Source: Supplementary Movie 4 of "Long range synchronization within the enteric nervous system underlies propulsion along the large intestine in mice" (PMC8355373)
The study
The authors remove the whole colon from C57BL/6J mice, keep it in warm oxygenated Krebs solution, distend it, and film the wall while recording smooth muscle electrical activity to infer enteric nerve firing.

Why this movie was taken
It is an expanded period of Supplementary Movie 3, in which Krebs solution is infused from the proximal end; no drug is mentioned. Two suction electrodes sit 30 mm apart: Electrode 1 (orange) in proximal colon, Electrode 2 (blue) in distal colon. Top left: video of the colon, oral end left, anal end right. Below: the two voltage traces, which can show slow junction potentials and fast action potentials (spikes). Right: spatio-temporal diameter map, oral left, anal right, with a vertical time scale; white is narrow (contracted), black is wide. The green line is the authors' marker of contraction position, in both video and map. Scale bars 1 s; no clock is printed and playback speed is not stated.

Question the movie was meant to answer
How does electrical activity at the two sites compare, and how does it relate to wall movement?

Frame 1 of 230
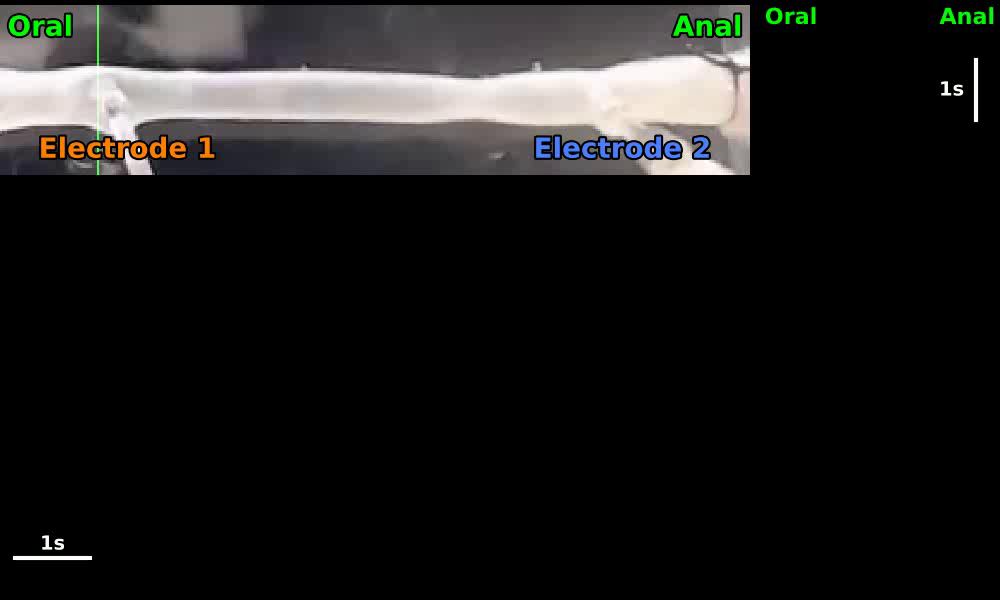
The isolated mouse colon still carries its complete motor circuit: circular and longitudinal smooth muscle, interstitial cells coupled to it, and the myenteric plexus between the muscle layers, cut off from brain and spinal cord. From other work, stretch of the wall activates enteric sensory neurons and interneurons. These drive excitatory motor neurons, releasing mainly acetylcholine and tachykinins, and inhibitory ones, releasing nitric oxide and purines. The resulting junction potentials move muscle toward or away from spike threshold; spikes admit calcium through L-type channels and the muscle shortens. Krebs infused from the proximal end supplies the stretch here. The two suction electrodes, 30 mm apart, ask whether proximal and distal muscle receive nerve input at the same time, or only as a contraction reaches each site.

At this moment the colon is a fluid-distended tube with no deep occluding ring. It is broad around Electrode 1, with the authors' contraction marker about 1.5 mm oral to it, and has a shallow waist roughly 8 mm oral to Electrode 2, beyond which the distal end bulges. The waist may be mild circular muscle tone or simply regional shape; one frame cannot separate them. Both voltage traces and the diameter map are still empty, so neural activity cannot yet be judged.

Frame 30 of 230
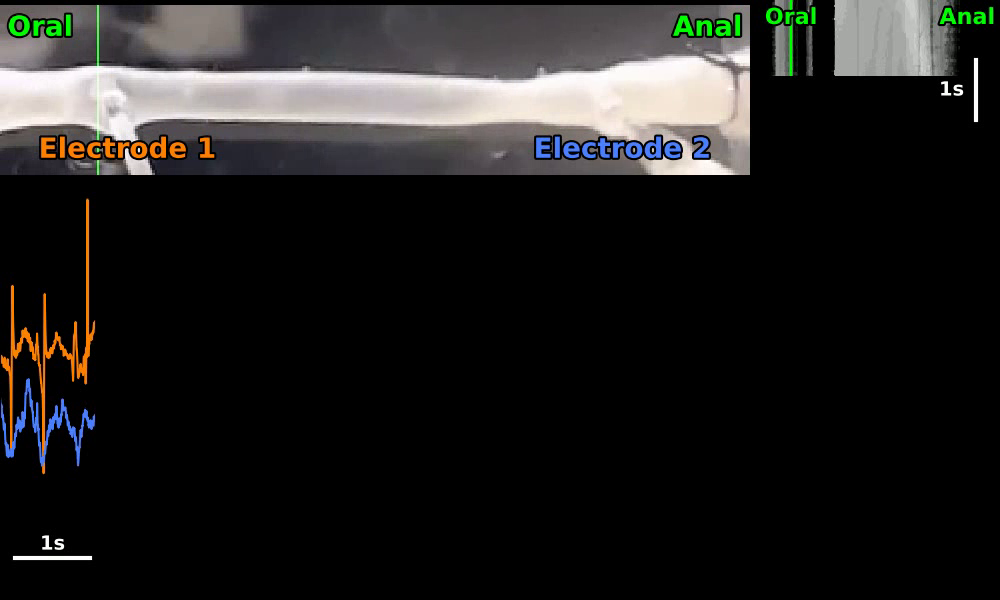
Muscle at both ends of the colon is being driven in a shared rhythm, although only the proximal site fires large spikes. In about 1.2 s of recording, Electrode 1 shows large spikes roughly 0.4 to 0.5 s apart, the third the tallest, riding on slower waves. Electrode 2 undulates at a similar interval of about 0.4 s, its first two troughs nearly coinciding with the proximal spikes, but without comparable spikes. Such matching across 30 mm suggests that a common enteric network delivers junction potentials to both regions, with proximal muscle closer to threshold and distal muscle held below it. Inhibitory input or weaker excitation could explain the difference. Three cycles cannot exclude chance alignment or movement artefact.

The proximal wall hardly narrows despite these spikes. The distal waist creeps anally and shows as a slanting pale band in the diameter map, so fixed regional shape is now less likely than shifting muscle tone or fluid displacement.

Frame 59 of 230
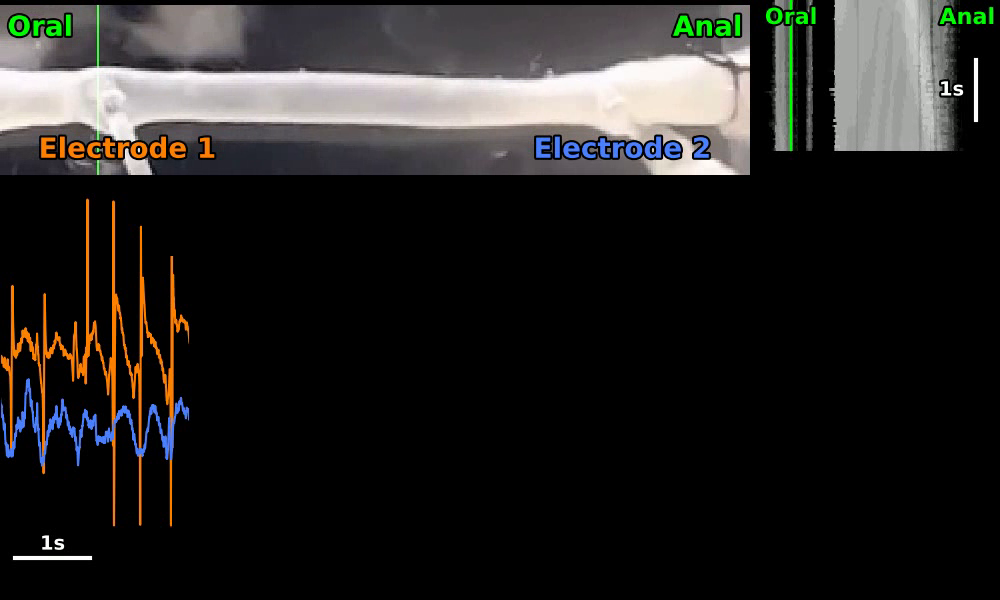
The shared rhythm is becoming faster and more regular, which fits enteric circuits firing in repeated synchronous bursts. Proximal muscle fires three more large spikes, now about 0.33 to 0.39 s apart, each at the end of a slow decline and followed by an abrupt positive shift that decays. This is what one would expect if each volley evokes a fast excitatory junction potential that carries the muscle to spike threshold. Distal muscle swings smoothly at nearly the same interval, its last two troughs aligning with proximal spikes, still without comparable spikes. Six cycles make chance alignment less likely. Other work links rhythmic firing near 2 Hz in mouse colon to coordinated activity of most myenteric neurons (PMC7418536), though a movement artefact remains possible.

The wall 1 to 3 mm oral to Electrode 1 now begins to narrow, losing roughly a tenth of its width in the second half of this interval. It does so smoothly, without a visible twitch per spike, so calcium from successive spikes is probably summing into slow circular muscle shortening. Meanwhile the distal waist drifts a little further anally and becomes shallower, showing slow redistribution of tone or fluid.

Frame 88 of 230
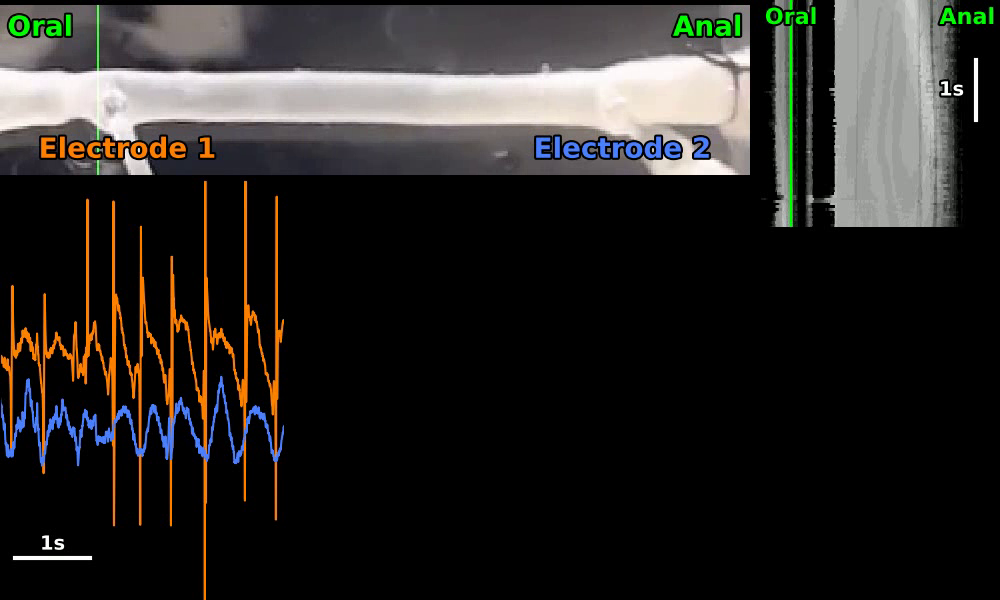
Enteric drive to both ends continues cycle for cycle, but the proximal response is strengthening and the pace has eased. Proximal muscle fires three more large spikes, the first the largest so far, each again ending a deepening decline. The intervals are now about 0.4 to 0.5 s, so the earlier acceleration was a brief variation within a roughly 2 to 2.5 Hz rhythm. Bigger spikes probably mean more muscle cells firing together, though electrode contact could also alter their size.

Distal muscle still swings once per proximal cycle without comparable spikes. Its troughs match the first and third spikes, but the middle one leads by about 0.1 s. That looseness fits shared network input better than a pure electrical artefact.

The wall just oral to Electrode 1 keeps narrowing and is now about a fifth thinner than at the start. Both edges move inward and a shallow neck forms, so this is probably real circular muscle shortening and not electrode movement alone. The largest spikes therefore accompany the developing contraction. A brief jolt near the second spike disrupts the map. The distal waist has flattened away.

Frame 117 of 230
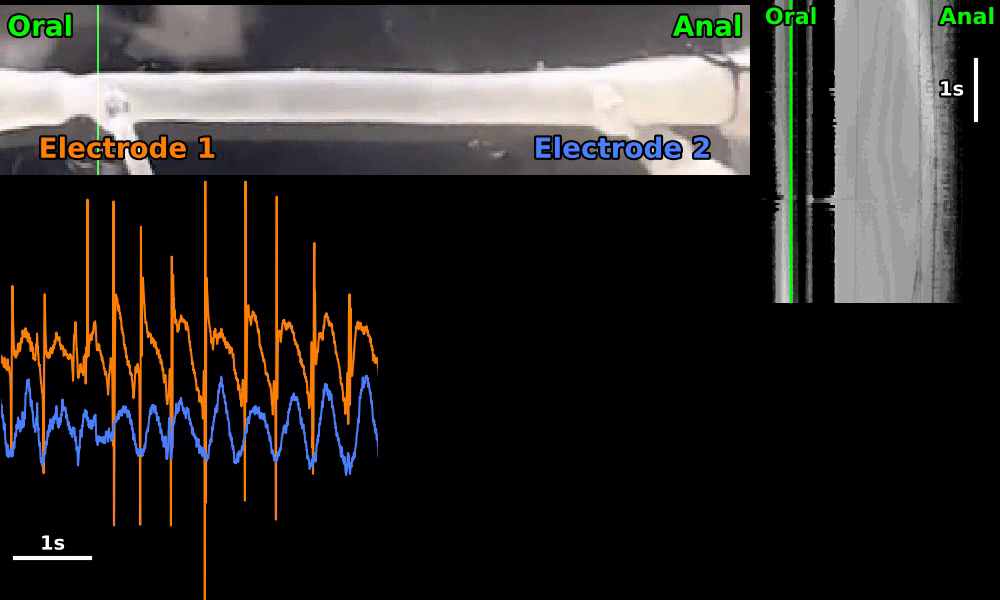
Nerve-driven oscillations are growing in distal muscle, while proximal muscle keeps the same rhythm with smaller spikes and its wall contracts further. Distal swings enlarge from cycle to cycle, with higher peaks and deeper troughs, probably because more enteric neurons are firing together or their volleys are better synchronised. Both new troughs align closely with proximal spikes, 0.45 to 0.5 s apart, which strengthens the case for shared timing over 30 mm. The last trough carries small fast notches, possibly weak spiking or noise, but still no large spikes.

The strengthening of proximal spikes noted earlier did not last: both are shorter, with little downward phase, although the slow waves persist. Yet the neck just oral to Electrode 1 keeps deepening at a steady pace, to more than a quarter below its starting width, and its map band pales. Force probably sums across successive spikes, while wall movement may weaken electrode contact and shrink them. No matching distal constriction appears, so shared electrical rhythm does not require contraction at both sites.

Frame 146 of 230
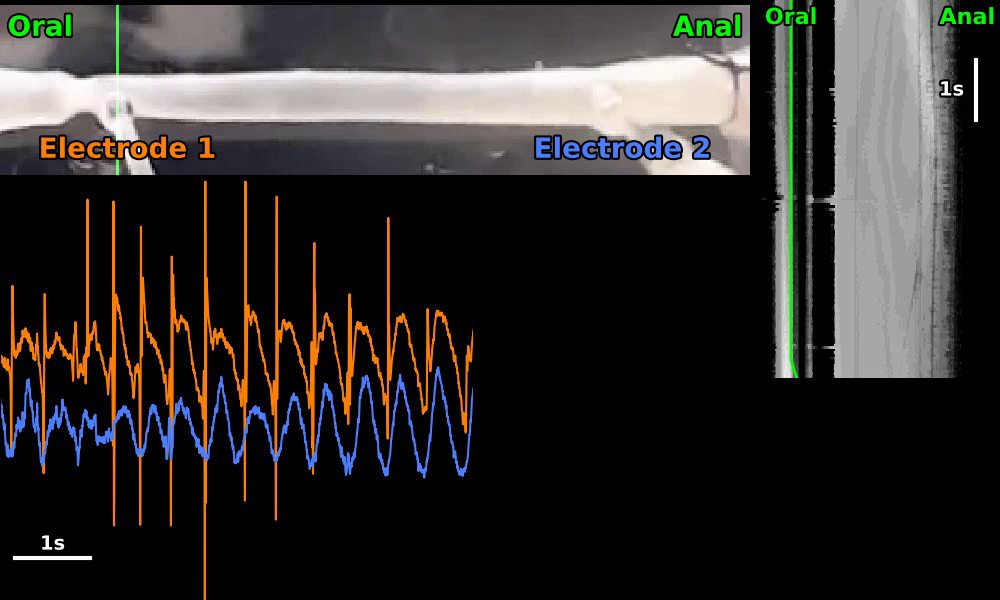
The proximal contraction is starting to travel anally while nerve-driven oscillations at both ends settle into close step. The neck just oral to Electrode 1 deepens to nearly 40% below its starting width and its map band whitens. Wall 2 to 3 mm anal to the electrode also begins to narrow, by about 10%, and in about the last 0.3 s the authors' marker moves roughly 1 mm anally, reaching the electrode. Other work attributes such spread to polarised enteric pathways, with ascending excitation behind a bolus and descending inhibition ahead (PMC3997013, rabbit colon), but this onset is too brief to test that.

Proximal spikes recur every 0.5 s or so: one tall, one small, and another just beginning. The tall spike during deepening narrowing weakens the idea that wall movement steadily shrank them; spike recruitment probably varies from volley to volley.

Distal swings have stopped growing but remain large and smooth, with peaks nearly matching the now rounded proximal waves. The distal notches did not develop into spikes, and no ring forms there, so the synchronous input still appears to stay below distal spike threshold.

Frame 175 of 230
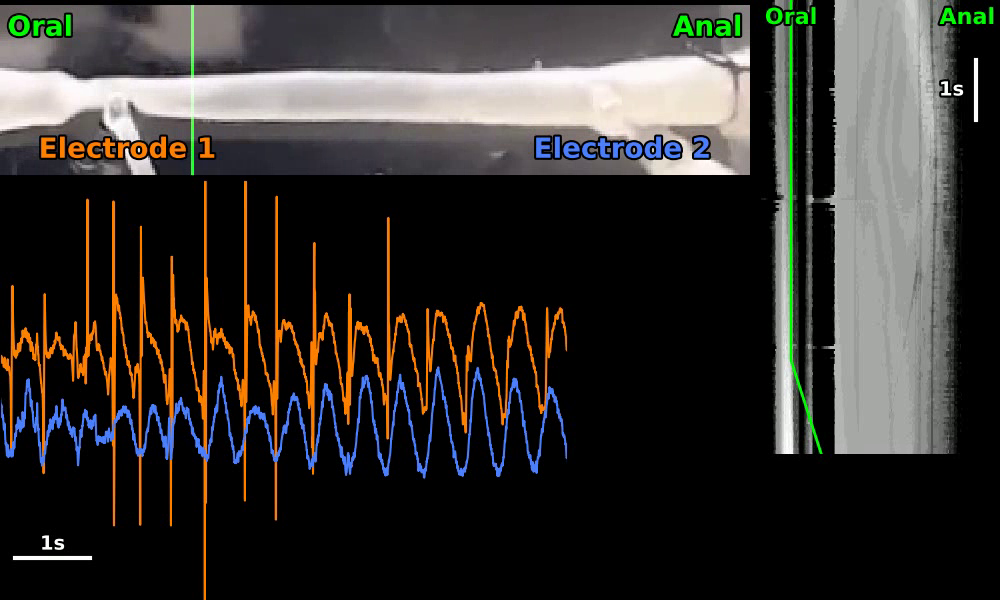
The contraction is spreading anally while muscle at both ends keeps receiving near-synchronous rhythmic input, so this timing is unlikely to be carried by the travelling ring. The neck has deepened and lengthened past Electrode 1, with its oral map band whiter, and the authors' marker moves about 4.5 mm in 1.2 s, nearly 4 mm/s. At that pace contraction would need 7 to 8 s to cover 30 mm, yet the 2 Hz waves match to roughly 0.1 s, with distal turning points slightly ahead. A widespread myenteric network fits best. The marker now lies over only gently tapered wall, perhaps the leading edge, and the electrode blanks the map there.

Proximal waves stay large, but only the third carries a small spike; the spike I thought was beginning did not develop. Falling excitation as the contraction passes, or wall movement at the electrode, could explain this. Distal peaks decline slightly, still without spikes or a ring.

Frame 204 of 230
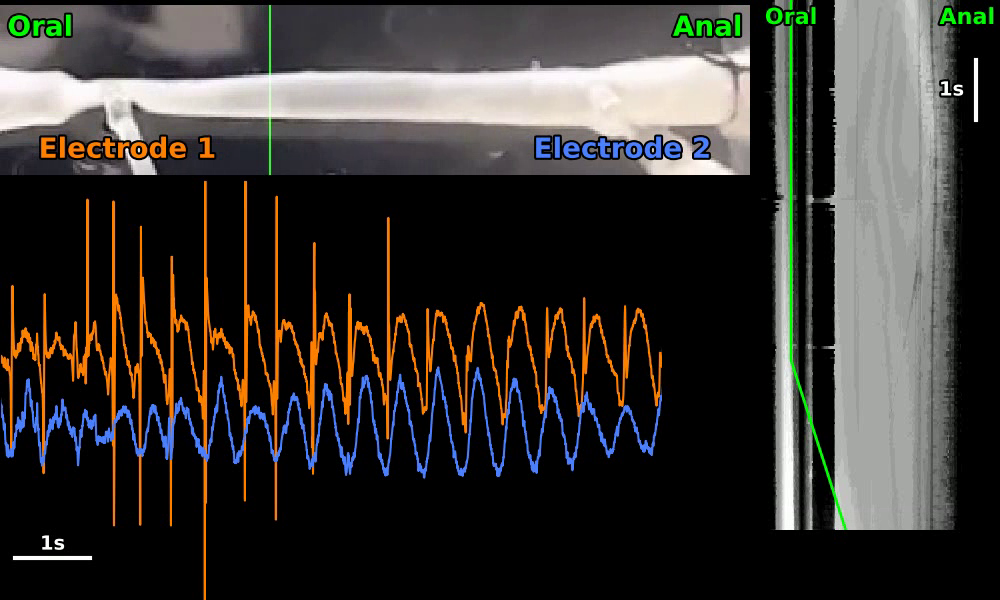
Contraction keeps advancing anally as shared rhythmic drive continues, but muscle at the two ends now responds with unequal strength. The authors' marker moves almost 5 mm in 1.2 s, still about 4 mm/s. Behind it, wall just anal to Electrode 1 has lost about 30% of its width, and narrowing of 10% or more now reaches about 9 mm beyond the electrode, showing as a new pale edge on the map. The marker therefore follows the leading edge of real wall narrowing, most likely circular muscle shortening.

Proximal waves hold their size at roughly 0.5 s intervals, and small spikes have returned on two successive cycles, with another upstroke starting. This weakens my earlier suggestion that excitation falls as the contraction passes.

Distal swings shrink to about half their earlier size, yet still match each proximal cycle, their peaks leading by up to about 0.15 s. Network timing therefore appears shared while local output varies. Fewer distal motor neurons joining each volley, or less synchronous firing, could explain the decline; so could changed electrode contact. Distal muscle still shows no comparable spikes or ring.

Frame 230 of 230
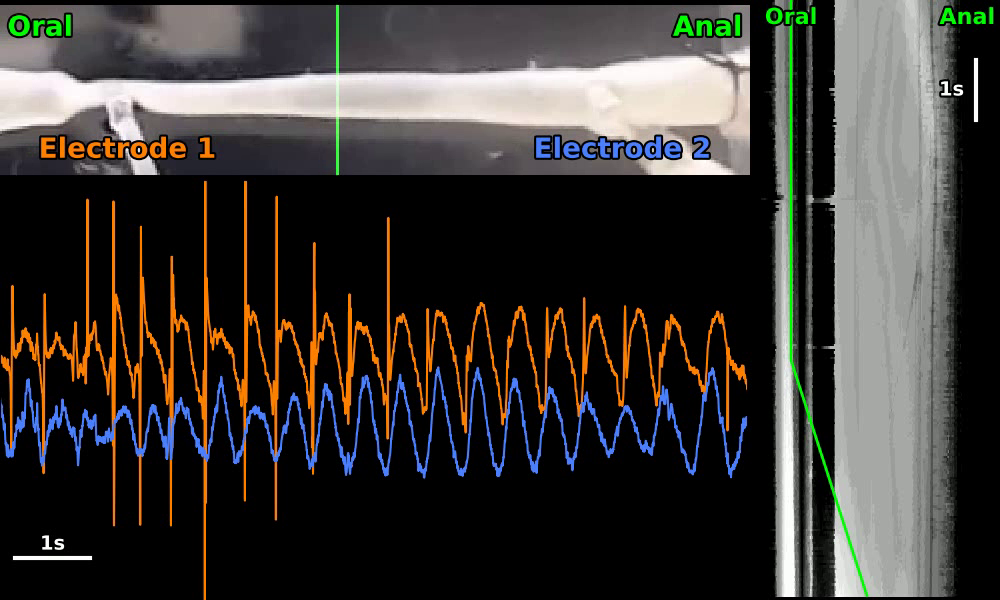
Distal muscle regains strong rhythmic drive while the contraction is still far from it, so the contraction's arrival does not set this input. Distal swings return to nearly full size, so the earlier shrinkage was temporary and progressive loss of electrode contact is less likely. Their peaks lead the proximal ones by about 0.1 s, and the cycle slows slightly to 0.55 to 0.6 s.

Proximal waves become somewhat shallower. The new upstroke carries only a small notch, then a sharp downward deflection comes during the fall of the last wave, close to the distal trough. Its different phase and shape leave spike or movement artefact open.

The marker keeps near 4 mm/s, ending about 13 to 14 mm past Electrode 1, while the pale wedge of narrowed wall widens behind it. Distal muscle ends without comparable spikes or a ring. Together this favours an extended enteric network timing both regions, with local excitability and the inhibition-excitation balance probably deciding where muscle spikes and contracts; without nerve block, that remains inference.

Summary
Distending fluid probably activates the myenteric network in the colon wall, whose motor neurons push muscle toward or away from spike threshold. Over about 9.4 s of recording (read from the scale bars), both ends carried a rhythm near 2 Hz. From 0.2 to 3.5 s proximal muscle fired large spikes about once per cycle. The interval shortened to about 0.35 s near 1.5 s, then lengthened to 0.4 to 0.6 s. The wall just oral to Electrode 1 barely changed until about 1.7 s, then narrowed steadily: by roughly a tenth at 2.4 s, a fifth at 3.6 s and nearly 40% at 6 s. The authors' marker left at about 5.6 s, advancing anally near 4 mm/s and ending about 13 to 14 mm past Electrode 1, with narrowing wall behind it. Proximal waves meanwhile became rounder, with smaller, intermittent spikes after 5.5 s. A shallow distal waist drifted anally and flattened by 3.6 s. Distal swings grew until about 5 to 6 s, shrank by 8 s, then recovered, without comparable large spikes or a ring. The movie ends before contraction reaches Electrode 2.

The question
Partly answered. The two sites share a rhythm, with most cycles matching to within about 0.15 s across 30 mm (frames 59, 117, 175, 230), but they differ in output: only proximal muscle fires large spikes and develops a propagating contraction. Contraction moving at 4 mm/s would need 7 to 8 s to cross that distance, so its arrival does not set the distal rhythm (frames 175, 230). Proximal spikes precede visible narrowing there by about 1.5 s in this clip, and the distal rhythm runs throughout without a ring, so rhythmic input alone does not produce contraction. A shared enteric network fits best, but without nerve block this is inference. Distal activity during contraction is not shown here. In the longer Supplementary Movie 3 of this recording, large distal spikes begin about 1 s after this clip ends, with the marker still about 12 mm oral to Electrode 2, and proximal activity falls quiet within about a second.

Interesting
1. The phase between the ends drifts. Distal waves trail proximal ones by about 0.03 to 0.06 s from 2 to 4.5 s, coincide near 5.3 s, then lead by about 0.13 s near 8 s. A single shared artefact would not shift this way, so the network may have several or shifting pacing sites. Fairly sure of the lead; the early lag is small and spikes distort proximal wave shape. Test with electrode arrays and myenteric calcium imaging, with tetrodotoxin or hexamethonium.

2. Proximal spikes are largest, at 2.6 to 3.5 s, while the neck is forming, and small once it is deep, although narrowing then continues and spreads. Large spikes may start shortening that later needs little spiking, or later spikes may come from muscle outside the narrowed ring. Fairly sure of the timing; changing electrode contact could explain the size. Test with intracellular recording from each layer, force measurement, and nifedipine.

3. Three brief map disruptions, near 1.4, 3.1 and 5.4 s, fall close to proximal spikes, yet other large spikes cause none and the narrowing shows no consistent twitch per spike. The bath background changes with the proximal wall while the distal end hardly does, so local jolts of tissue or fluid are likely. Low confidence that spikes cause them, or that movement makes the deflections. Test with high-speed video and recordings with contraction blocked.

